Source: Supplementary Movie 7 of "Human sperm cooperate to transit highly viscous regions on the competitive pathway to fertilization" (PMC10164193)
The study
The authors place human semen against a more viscous medium in a microfluidic channel, to mimic the viscosity contrasts of the female reproductive tract, and film how sperm swim and behave towards one another after moving from the low-viscosity seminal fluid into the viscous medium.

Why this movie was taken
Most experiments use a medium thickened with polyvinylpyrrolidone (PVP). This is one of three movies made with a different thickener, methylcellulose (1%, nominal viscosity 100 cP, shear-thinning), as a check on whether the behaviour seen in PVP depends on viscosity or on PVP chemistry. It is a single-panel grayscale transmitted-light view with no fluorescent marker; the paper's method is an EVOS microscope at 20× magnification, with the channel kept at 37 °C before imaging. Whether the sample is frozen-thawed donor or fresh patient semen is not stated. No clock or scale bar is visible in the first and last frames, and frame interval and playback speed are not given.

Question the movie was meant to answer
How do human sperm swim, and how do they behave relative to neighbouring sperm, in a viscous medium that is not based on PVP?

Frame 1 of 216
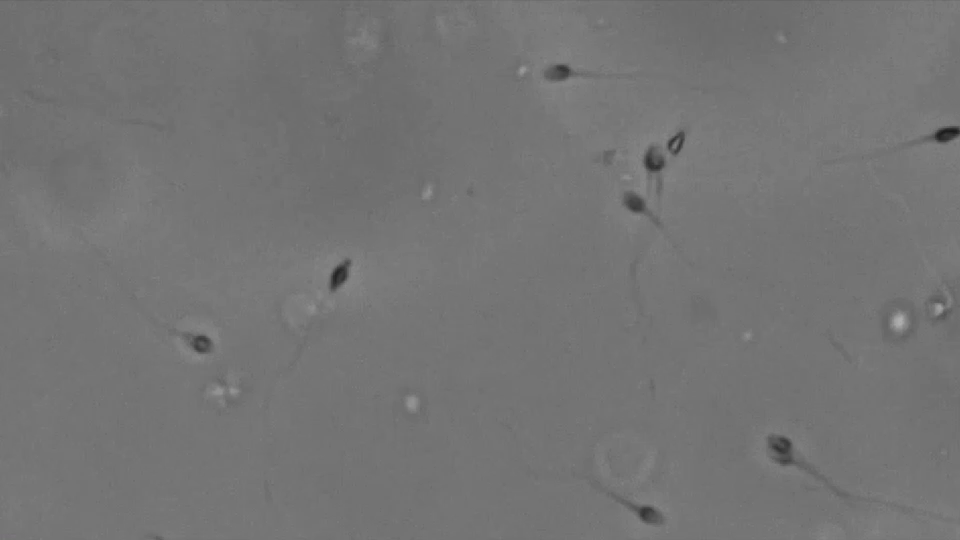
Human sperm are filmed here after entering a methylcellulose medium far thicker than seminal plasma. Each cell packs its DNA into a flattened head, wraps mitochondria around the midpiece, and swims with a flagellum in which dynein motors slide microtubule doublets to send bending waves toward the tip. At this scale inertia is negligible, so propulsion comes from the flagellum's anisotropic drag. In other work, raising viscosity damps bending near the head and confines the wave toward the distal tail; it reduces yaw in human sperm in 1% methylcellulose (PMC6197292) and suppresses rolling in bovine sperm (PMC8387022). Sperm swimming close together can also couple through the fluid or stick by their heads. The movie asks whether swimming and association seen in PVP also occur in a chemically different polymer.

At the start the population is sparse and mostly solitary, with heads pointing in different directions, so no common heading is evident. The exception is a cluster near the top: a round dark head with two proximal tails leaving its base, which may be two overlapping sperm, a narrow head just ahead of its flank, and another sperm lying behind, across the trailing tails. The lower-right head also has a lobed, double outline. One frame cannot tell attachment from a chance crossing. Some heads appear as broad ovals and others as narrow, dark profiles, probably flat and edge-on views of the same paddle shape. Several proximal tails look fairly straight, which would fit viscous damping, but beating and motility cannot yet be judged.

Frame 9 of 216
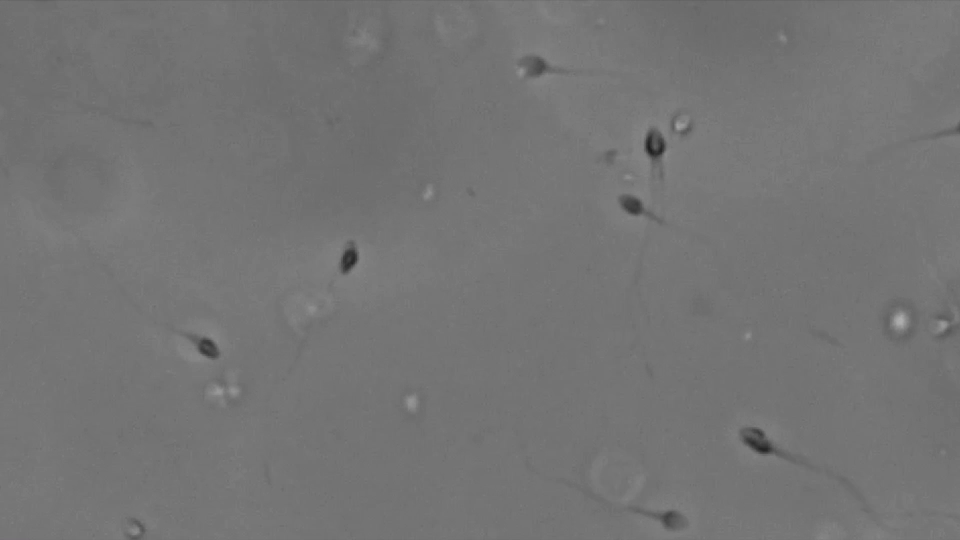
The sperm are actively propelling themselves through the methylcellulose. Most heads advance along their own axes with the flagellum trailing, and they go in different directions: left, right and up. That rules out bulk flow as the main driver. Speeds differ: several cells cover about a head length, while the one at lower left and the cell behind the upper cluster barely advance.

The upper cluster keeps pace as a unit: the dark head, still with two proximal tails at its base, and the narrow head beside it both move forward. The narrow head turns into a bright, rounded body over these frames, so it probably rolls or shifts in depth. The rear cell stays almost in place while they pull away, so it was probably just lying across their tails. Hydrodynamic coupling or weak adhesion could hold the cluster together, but so could chance parallel courses over so short an interval.

Some heads switch between broad and narrow, or dark and pale, suggesting rolling or tilting persists, although focus changes contribute. Proximal tails stay fairly straight while distal curvature changes, consistent with viscous damping near the head.

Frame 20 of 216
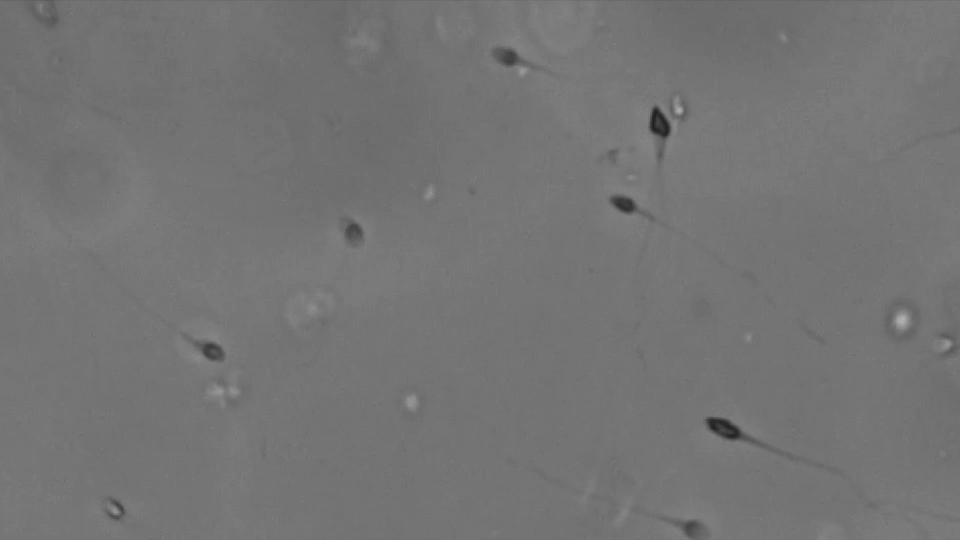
The sperm keep swimming independently through the methylcellulose, while the upper cluster remains the clearest sustained association. Its dark head, which still carries two flagella, and its brighter, probably defocused neighbour advance together and draw closer. A short pale filament trails from the bright body, so it is probably a sperm lying at another depth, which would make this a group of three. Staying matched over this longer interval makes chance parallel courses less likely, but does not separate hydrodynamic coupling from head adhesion. Both profiles change outline as they go, so the cells are probably rolling or tilting.

The cell behind them creeps slightly along its own axis. More of its flagellum is now visible, running diagonally across the cluster's tails, which supports a crossing rather than membership of the group.

The lower-right sperm advances more than a head length behind a fairly straight proximal tail; a second distal filament near its tail may belong to another cell. Elsewhere sperm move in different directions while suspended particles stay nearly put, so self-propulsion explains the motion and no shared heading has emerged.

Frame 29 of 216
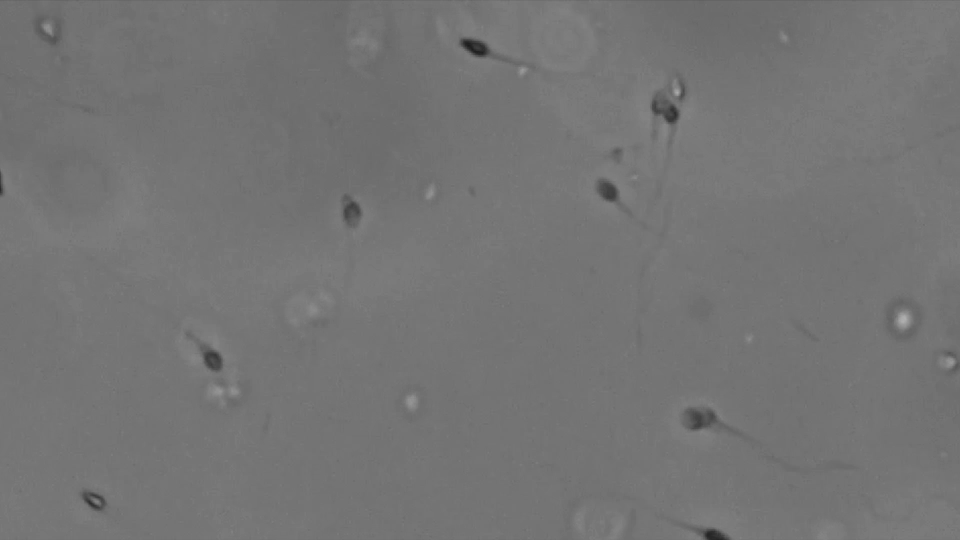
Sperm association now looks more common than a single cluster, because cells that seemed solitary resolve into closely packed ones. The dark head of the upper cluster is two overlapping sperm: as it tilts or rolls, it opens into two touching heads, each with its own tail. The bright body beside it keeps pace, turns narrow and then broad again as sperm heads do, and has a pale filament behind it, so it is most likely a third sperm at a different depth.

The lower-right swimmer likewise shows two overlapping head profiles after advancing about a head length. Its extra distal filament therefore more likely belongs to a partner. Shared motion with head contact favours adhesion or close hydrodynamic coupling, which these frames cannot separate.

The cell behind the first cluster is now advancing, and its axis has turned somewhat toward the cluster's heading, with its tail meeting theirs. This could be an early attraction or ordinary yaw. The lower-left cell also progresses, while other sperm still head in different directions. Another bright, out-of-focus head has entered from the top left edge.

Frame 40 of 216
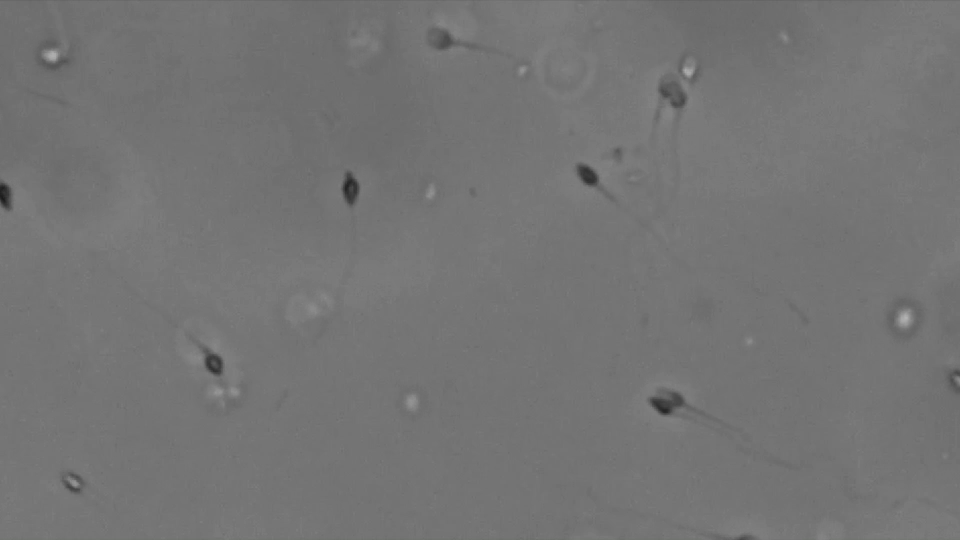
The lower-right swimmers are travelling as a true pair: their overlapping profiles resolve into one dark, narrow head beside a paler, broader one, with two flagella trailing almost parallel as both advance. The differing views suggest that partners can tilt or roll separately while remaining in contact, which would fit a flexible head association, though close hydrodynamic coupling is still possible.

The upper cluster also persists: its two dark-tailed heads stay in contact with their proximal tails now clearly separate, and the bright third head travels with them, slightly farther ahead.

The cell behind that cluster has moved away on its own diagonal course, so the earlier suggestion of attraction now looks wrong; its tail was probably just crossing theirs. A short filament farther along the same line is probably its distal tail.

The top solitary sperm changes from narrow and dark to broad and pale as it advances, consistent with continued rolling. The lower-left sperm barely moves, and headings remain mixed, so association is local rather than population-wide.

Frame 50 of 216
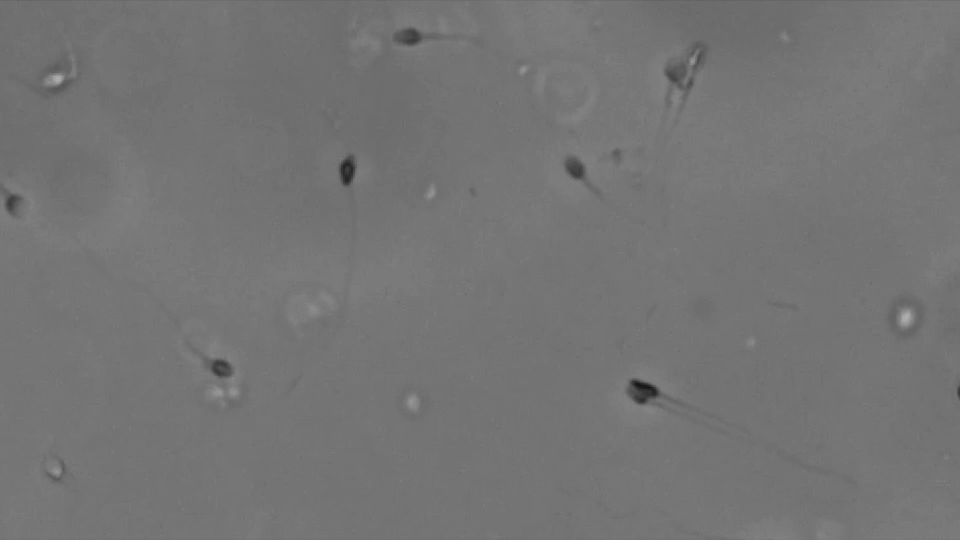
The lower-right pair keeps swimming as a unit, its two heads in contact and its flagella trailing nearly parallel as it advances about a head length. Their contrast has exchanged: the formerly paler, broader head is now the darker one, while its partner has faded. Probably the heads roll or tilt out of step, or the whole pair rotates; either way the association survives the motion.

In the upper cluster, the bright body stretches into a narrow profile and a pale line runs back from it across the right-hand dark head, as a flagellum would. It is therefore a sperm rather than a carried particle, and with the two dark-tailed heads beside it the group holds three cells.

The cell behind this cluster continues alone. Its separate distal filament moves with the head and changes angle, supporting its identity as the beating tail end while the proximal tail stays fairly straight, as expected under viscous damping. Near the top left edge, the out-of-focus newcomer swims inward with its flagellum leaving the head at a sharp angle, so its neck is strongly bent. Solitary heads still alternate views, and headings remain mixed.

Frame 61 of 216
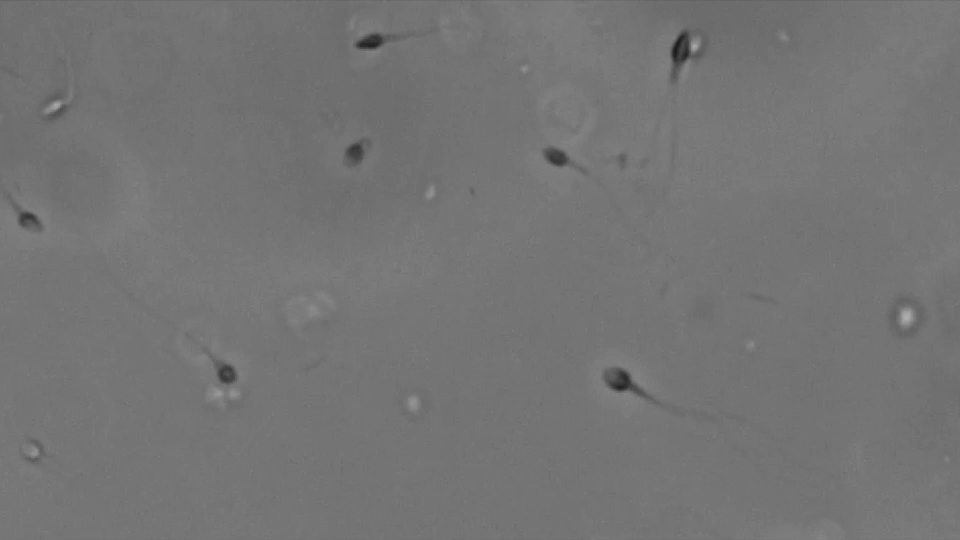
The paired sperm stay together while the lower-right pair rotates enough to disguise itself as one cell. Over about a head length of travel, its two head profiles merge into one dark oval, but two flagella remain: they run closely together behind the heads and fork farther back. The heads are therefore probably stacked along the viewing axis, not fused or separated. Continued contact through this reorientation favours adhesion, although hydrodynamic coupling could still contribute.

In the upper group of three, the two dark heads close into a single profile in the same way, while the bright third head stays at their flank and the dark flagella trail together behind.

The solitary sperm at upper left-centre pales and most of its tail fades, while a short distal segment stays visible and shifts. Its flagellum probably tilts out of focus, consistent with some three-dimensional motion persisting. The lower-left cell still barely advances, and the newcomer at the left edge swims on with its neck sharply bent. Other solitary cells keep divergent headings, so association has not produced population-wide alignment.

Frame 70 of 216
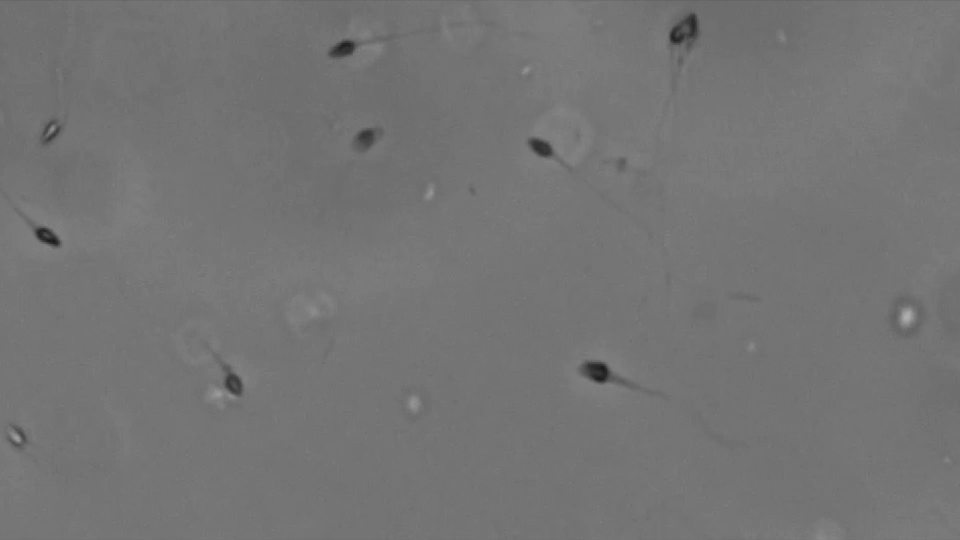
The upper cluster is a group of three sperm joined by their heads. As it advances, the bright head disappears beside the dark ones and two dark-rimmed heads open into a narrow wedge, but three flagella can be followed just behind them: two dark ones and a pale one at another depth. The third head is therefore probably overlapped or passing through focus rather than lost. The heads change view and angle without separating, which fits flexible adhesion near their tips, although close coupling through the fluid could add to it.

The lower-right pair covers about another head length with its profiles still overlapping. Its flagella, forked earlier, now follow nearly one path, with a fairly straight proximal part and a distal bend, perhaps because the tails are beating closer together or lie above one another.

Solitary sperm swim at comparable speed on separate headings, so association gives no obvious speed advantage here. The left-edge and lower-left cells turn from broad to narrow profiles, so rolling or tilting continues. The upper left-centre cell advances nearly a head length while its axis swings, about as fast as the group of three.

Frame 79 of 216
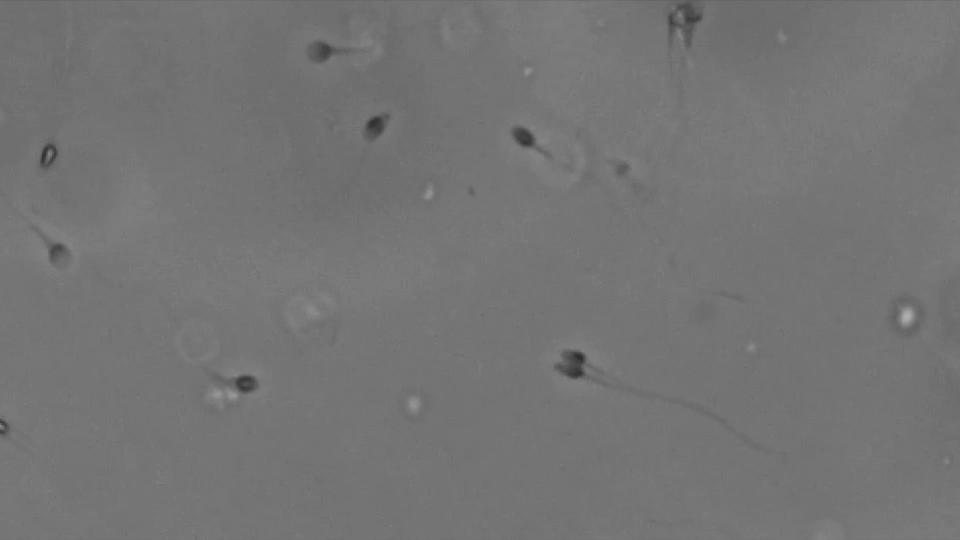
The lower-right sperm are still a pair, and their single dark profile opens into two side-by-side heads as they advance about a head length. This supports the earlier reading that one head lay over the other, and the pair has probably rolled to bring both into view. A notch appears first between the head tips while the flanks stay close, so contact probably lies along the sides of the heads. Two proximal flagella leave the heads separately, then run along nearly one path with a shared distal bend. That would fit beating in step through close hydrodynamic coupling, but the individual waves cannot be resolved.

The upper group starts to leave the field with its proximal tails more widely splayed: a pale flagellum runs between two dark ones, confirming three cells. Its heads can evidently pivot without the group breaking up.

The top and left-edge solitary sperm turn from narrow and dark to broad and pale, so rolling or tilting persists without a partner. The lower-left cell mainly swings its head round beside debris, perhaps because its tail is snagged.

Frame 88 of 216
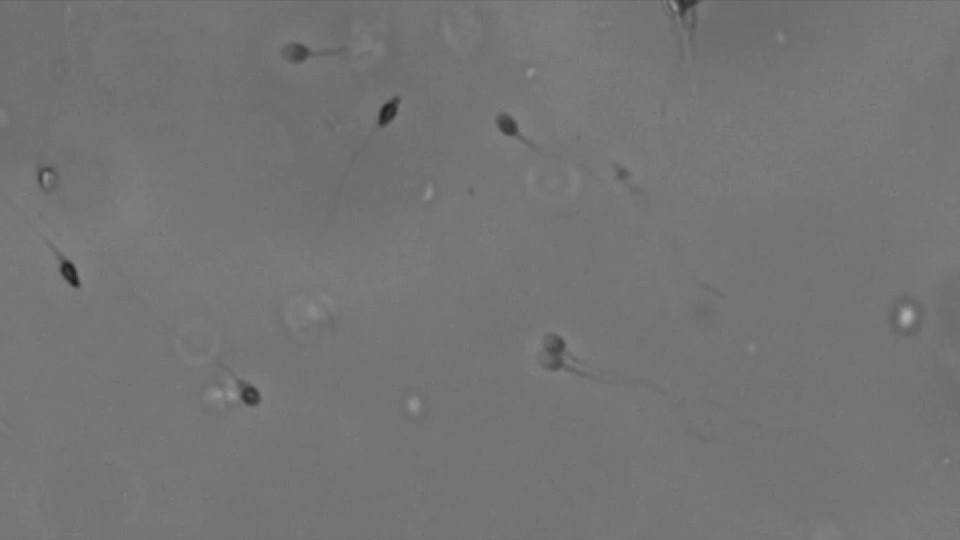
The lower-right sperm roll together as a joined pair. Over about a head length of travel, both heads turn from dark, narrow profiles to pale, rounded ones, touching along their flanks. Earlier their views alternated; this near-synchronous turn favours rotation of the whole pair, with the head contact acting as a flexible hinge. That fits adhesion, though fluid coupling is not excluded. Their proximal flagella stay separate and fairly straight, while the distal region bends more sharply and seems to split into faint branches. The single distal path seen before was therefore probably a passing overlap or brief synchrony, not a fixed bundle.

The upper group of three has almost left the field, still together as far as it can be followed: a bright head reappears beside the dark ones, its pale flagellum running with their two dark tails.

Solitary sperm at upper left-centre and the left edge turn narrow and dark as they advance, so rolling or tilting clearly continues in methylcellulose. The first again covers most of a head length. The lower-left cell still pivots beside the debris as it edges past, and the pair remains no faster than the best single swimmers.

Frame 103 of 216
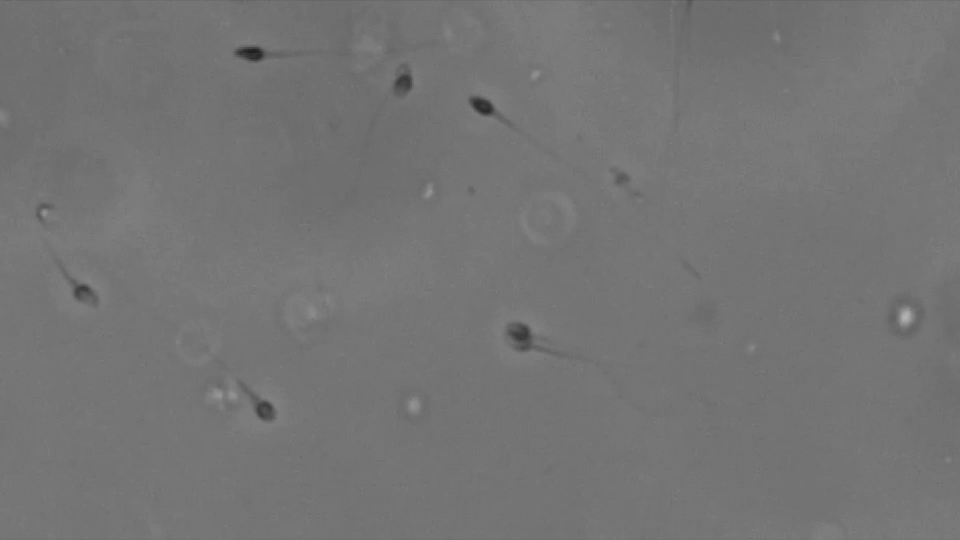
The joined sperm at lower right have rolled again, so their association has now survived repeated turning. Over somewhat more than a head length of travel, the side-by-side pale heads swing until one dark head largely covers its paler partner, while both proximal flagella stay visible. Returning to an overlapping view fits rotation of the whole pair about its swimming axis, with adhesion still favoured over fluid coupling alone. The pair's speed lies within the range of the single swimmers, and the top solitary cell outpaces it.

The solitary sperm roll out of phase: the top cell turns from broad and pale to narrow and dark, while the upper left-centre and left-edge cells do the reverse. Such independent turning argues against a focus drift.

The lower-left sperm now advances most of a head length away from the debris, weakening the idea that its tail is snagged. The heads of the upper group of three have left the field, with only their tails trailing behind.

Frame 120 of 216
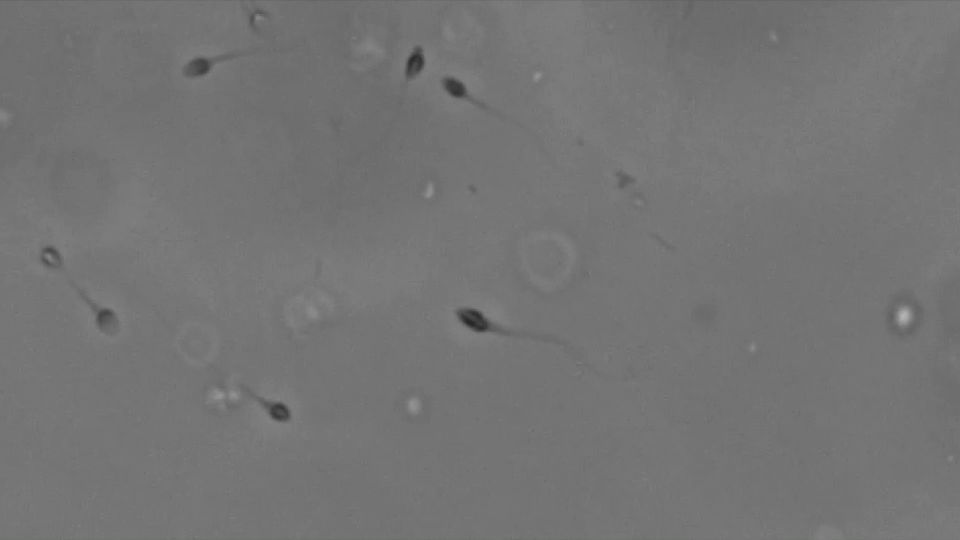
The pair continues its joint roll: over about two head lengths, the overlapping heads become one compact, narrow profile with a pale seam along its length. The two heads are probably now edge-on with their flat sides together. Their proximal flagella, distinct before, run along nearly one path, with bending concentrated distally. Closing up like this without separating again fits flexible adhesion, though matched beating could help hold the tails together. The pair outpaces most solitary cells but not the top one.

At the left edge, the bright-centred sperm that entered with a sharply bent neck now swims in line behind another cell, slightly narrowing the gap to the leading sperm's tail; its neck angle is not evident in this view. A newcomer at the top edge takes on the same bright-centred look after first appearing narrow and dark, as expected of sperm heads passing through focus. Whether the bent-neck cell is following, attached or crossing is undecided.

The top sperm turns broad and pale as its course veers, while its nearest neighbour turns narrow and dark, so independent rolling continues.

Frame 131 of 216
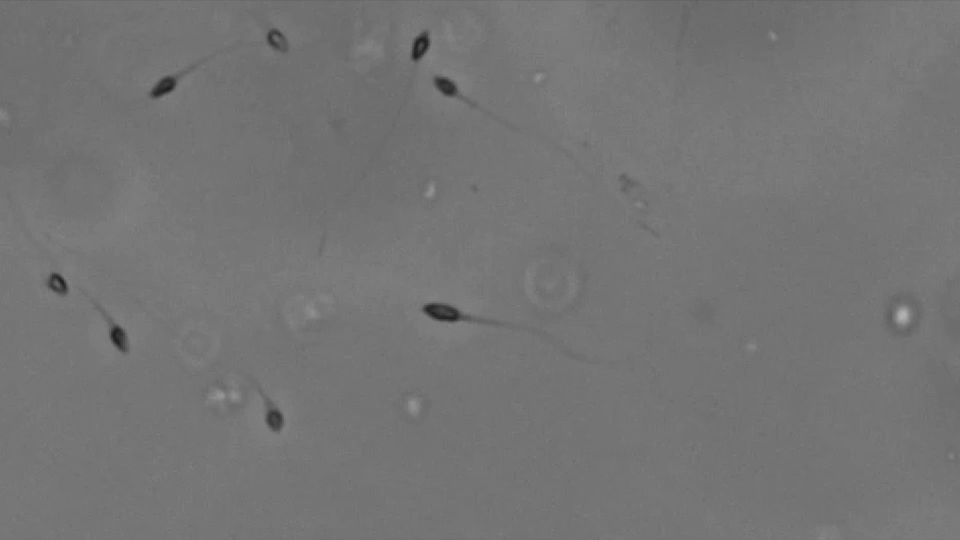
The pair stays locked through more than another head length of travel. Its heads now form one smooth, narrow profile with a pale central seam, and its flagella follow nearly one path, with bending mostly in the distal half. Two cells cannot be told apart here, so the count rests on the earlier frames; tight edge-on stacking is the likely reason.

The bright-centred sperm at the left edge darkens toward ordinary focus, with its tail trailing behind it. It and its leader advance at similar speed, their gap almost unchanged and their heads not touching, so it is following or on a parallel course rather than attached. The newcomer at the top swims away from its neighbour on a diverging course, so that meeting was a crossing.

The upward-swimming cell's flagellum comes into view as far as a distal filament that advances with it, showing a nearly straight proximal tail, as viscous damping predicts. The lower-left cell mostly pivots again, so partial snagging remains possible.

